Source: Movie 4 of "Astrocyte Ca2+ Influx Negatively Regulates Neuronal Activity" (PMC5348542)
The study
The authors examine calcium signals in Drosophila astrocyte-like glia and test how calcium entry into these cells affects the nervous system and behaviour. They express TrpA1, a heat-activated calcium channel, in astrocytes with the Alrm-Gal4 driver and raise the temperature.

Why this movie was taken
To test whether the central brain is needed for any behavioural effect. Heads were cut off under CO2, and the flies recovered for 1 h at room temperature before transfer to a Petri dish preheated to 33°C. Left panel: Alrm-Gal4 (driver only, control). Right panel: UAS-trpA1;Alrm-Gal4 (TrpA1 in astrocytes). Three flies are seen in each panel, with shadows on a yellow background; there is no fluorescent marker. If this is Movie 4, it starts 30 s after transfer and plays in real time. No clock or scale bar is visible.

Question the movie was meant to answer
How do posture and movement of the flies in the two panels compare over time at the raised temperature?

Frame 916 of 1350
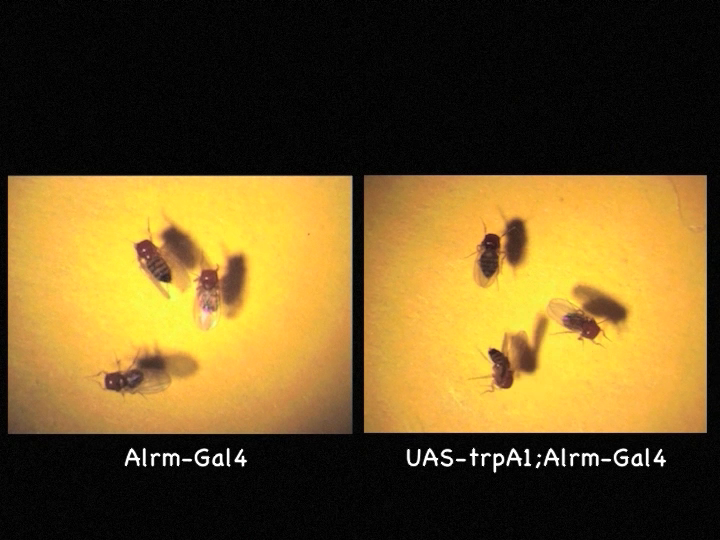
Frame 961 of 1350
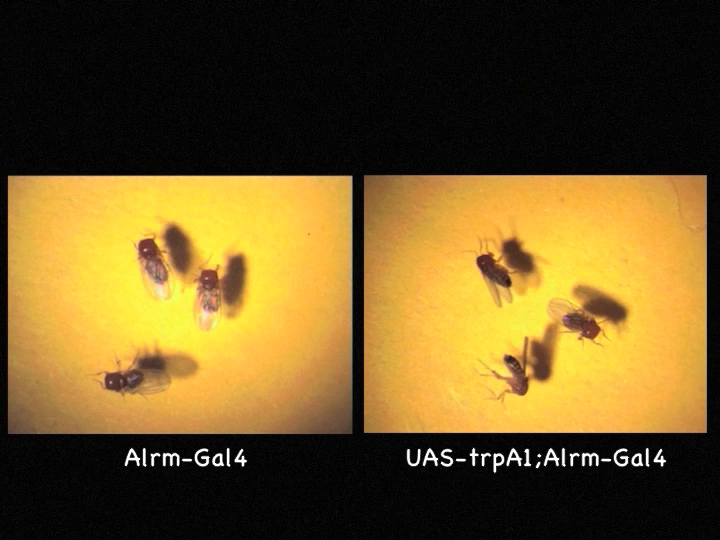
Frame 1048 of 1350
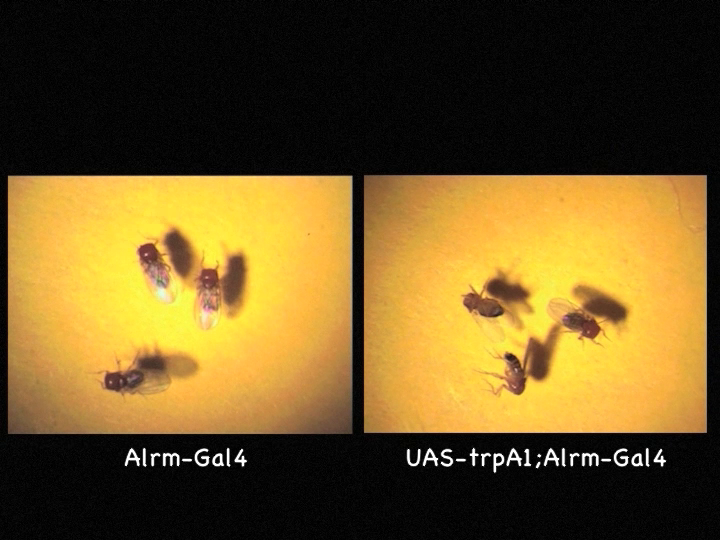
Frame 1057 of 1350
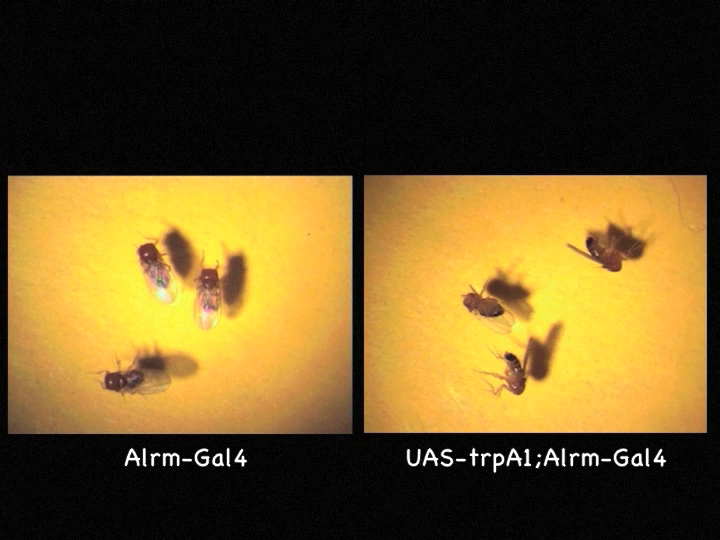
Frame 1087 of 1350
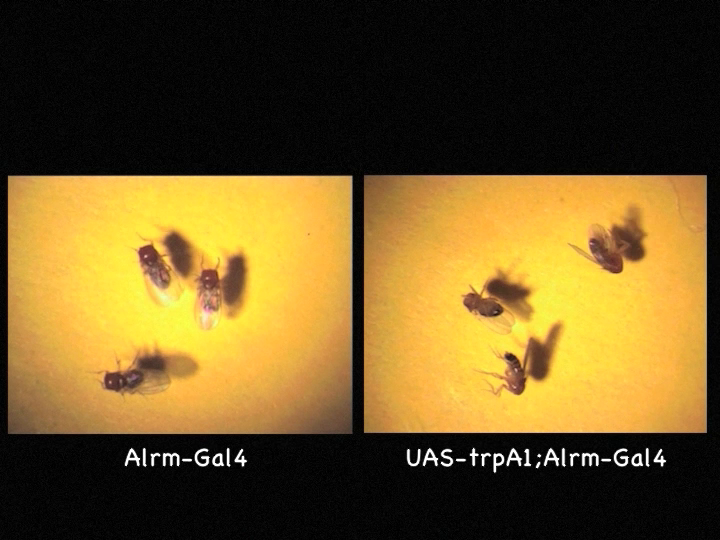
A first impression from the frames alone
Explosive outbursts after long quiet, clustered in time across three headless TrpA1 flies. Frames show three mostly quiet, upright flies each being thrown off its feet within a few frames. All three onsets fall in about 140 frames after some 900 without a fall, and no control falls. Simple suppression of motor output does not predict violent movement. Inference: rising astrocyte calcium pushes the ventral cord past an excitability threshold at a similar time in each animal, perhaps through altered GABA or glutamate handling. Alternatives are release from suppression, a delayed heat dose shared by the plate, or one fly's movement provoking the next.

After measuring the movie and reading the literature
Headless flies leap, thrash, then freeze
In one film, three of three headless flies carrying a heat-activated calcium channel in their astrocytes stood almost still, were thrown off their feet one after another, moved for a few seconds and then became motionless, while none of three control flies fell.

Headless flies can stand and move because the nerve cord runs posture and reflexes. The paper uses them to ask whether calcium entering cord astrocytes is enough to paralyse a fly, and this film is its only display of the result. No test of cause is possible from it: calcium, nerve activity and plate temperature were not recorded on film, and headless UAS-only flies are not shown.

What is seen is clear. The flies have no heads, and the other files opened show larvae and intact flies. For about 900 frames the three TrpA1 flies hardly move: 21% of frames are above threshold, against 78% for controls. Then 3 of 3 are thrown off their feet, at 910-913, 958-961 and 1048-1051, while 0 of 3 controls fall. Limb and wing movement continues for about 90-130 frames. After 1171 the TrpA1 panel is active in 0-2% of frames; the same measure still finds controls moving in 77-79%. Background and upright flies continue across each event, so a splice or knock is unlikely.

Some measurements complicate this. The quiet is not absolute. Small movements precede the throw in two of three flies, not the third. One control step changes nearly as many pixels as a throw, though that fly stays upright. Fly 2's wings move just before fly 3 goes, so the flies may not be independent. In Movie 2 motion of intact TrpA1 flies declines without a visible burst, at low resolution, and the larval trace in Fig. 2C fades without one.

My best reading, at even odds, is a brief discharge of the cord as paralysis begins. An escape jump followed by failed righting is the main rival. Close timing is expected from shared heat, and synchrony or a calcium threshold is not shown.

The paper reports the paralysis without counts for headless flies; what I read mentions no burst, and its scheme gives seizure to cortex glia and suppression to astrocytes. The nearest opened paper shows heat-triggered convulsion then immobility after a different manipulation of all glia. TrpA1 in ventral-cord cortex glia also causes seizures. What remains new is small: three astrocyte-TrpA1 flies without brains that thrash before they stop.

A test: film isolated headless flies of each genotype on a measured temperature ramp, with flight-muscle recordings. Silent muscles during the throw would refute a central discharge. Throws in UAS-only flies would remove the astrocyte link.

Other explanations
1. Heat- or touch-evoked escape jump in a weakened fly that cannot land or right itself, then paralysis (0.25). For: the first step looks like a jump with wings opening; flies 1 and 3 stand very close before 910, so leg contact cannot be excluded for fly 1. Against: movement lasts 90-130 frames; 0 of 3 controls fall. Sustained kicks could still be failed righting.
2. Loss of balance as limbs fail, without a central discharge (0.1). For: all three end collapsed. Against: 45-69 px displacement within a few frames.
3. One fly setting off the next (0.1). For: fly 2 stirs at 934-937 while fly 1 thrashes, and moves its wings just before fly 3 goes. Against: onsets are 48 and 90 frames apart and no contact with fly 2 or fly 3 is visible before they go.
4. Knock or air puff (below 0.05). Against: at 913 fly 2 shows 0 changed px, the neighbours stay put, and the background does not shift.
5. Splice or compression artefact (below 0.02). Against: background and upright flies continue across each event.
Release from suppression (rebound) is a version of a central discharge; the film cannot separate it.

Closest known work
Nearest opened: PMC11668239. repo>dube3a flies at 36-39°C show wing buzzing or spinning, then immobilization with twitching; about 49% lose posture and 48% convulse. Same: glial manipulation, heat, violent movement then immobility. Different: all glia, a ubiquitin ligase, intact flies.
PMC5348542 (opened): same film and genotype; reports the paralysis, not the burst.
PMC12262350 (opened; only 2,126 characters available): TrpA1 in ventral-cord cortex glia suffices for temperature-induced seizures. Different: cortex glia, not astrocytes. PMC13417042 appears to be its journal version (search opening only).
PMC6510531 (opened passages): cortex-glial calcium and seizures.
PMC5579280 (opened passages): bursts of motor activity before spreading depolarization and chill coma in locusts. Different: cold, locust.
PMC8553565 (not opened, search opening only): GABA-neuron hyperactivity can ignite spreading depression in mouse cortex.
Left as new: in 3 flies, movement burst before stillness with TrpA1 in astrocytes and no brain.

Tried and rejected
Duplicate frames, drift, splices and keyframe pulses: not the cause. Motion threshold 20 missed small twitches, so 15 and 9 were also used; the panel difference before and after the bursts held. A background corner in a check gave 3,006 changed px because the third fly and its shadow probably pass there; not used as a background. Clustering p of 0.03 rejected as evidence. Motion size alone rejected as a discriminator, since one control step reaches 2,272 px. Movie 2 gave no visible burst. Ten literature searches found no report of this burst, but they match only titles and abstracts of open papers.

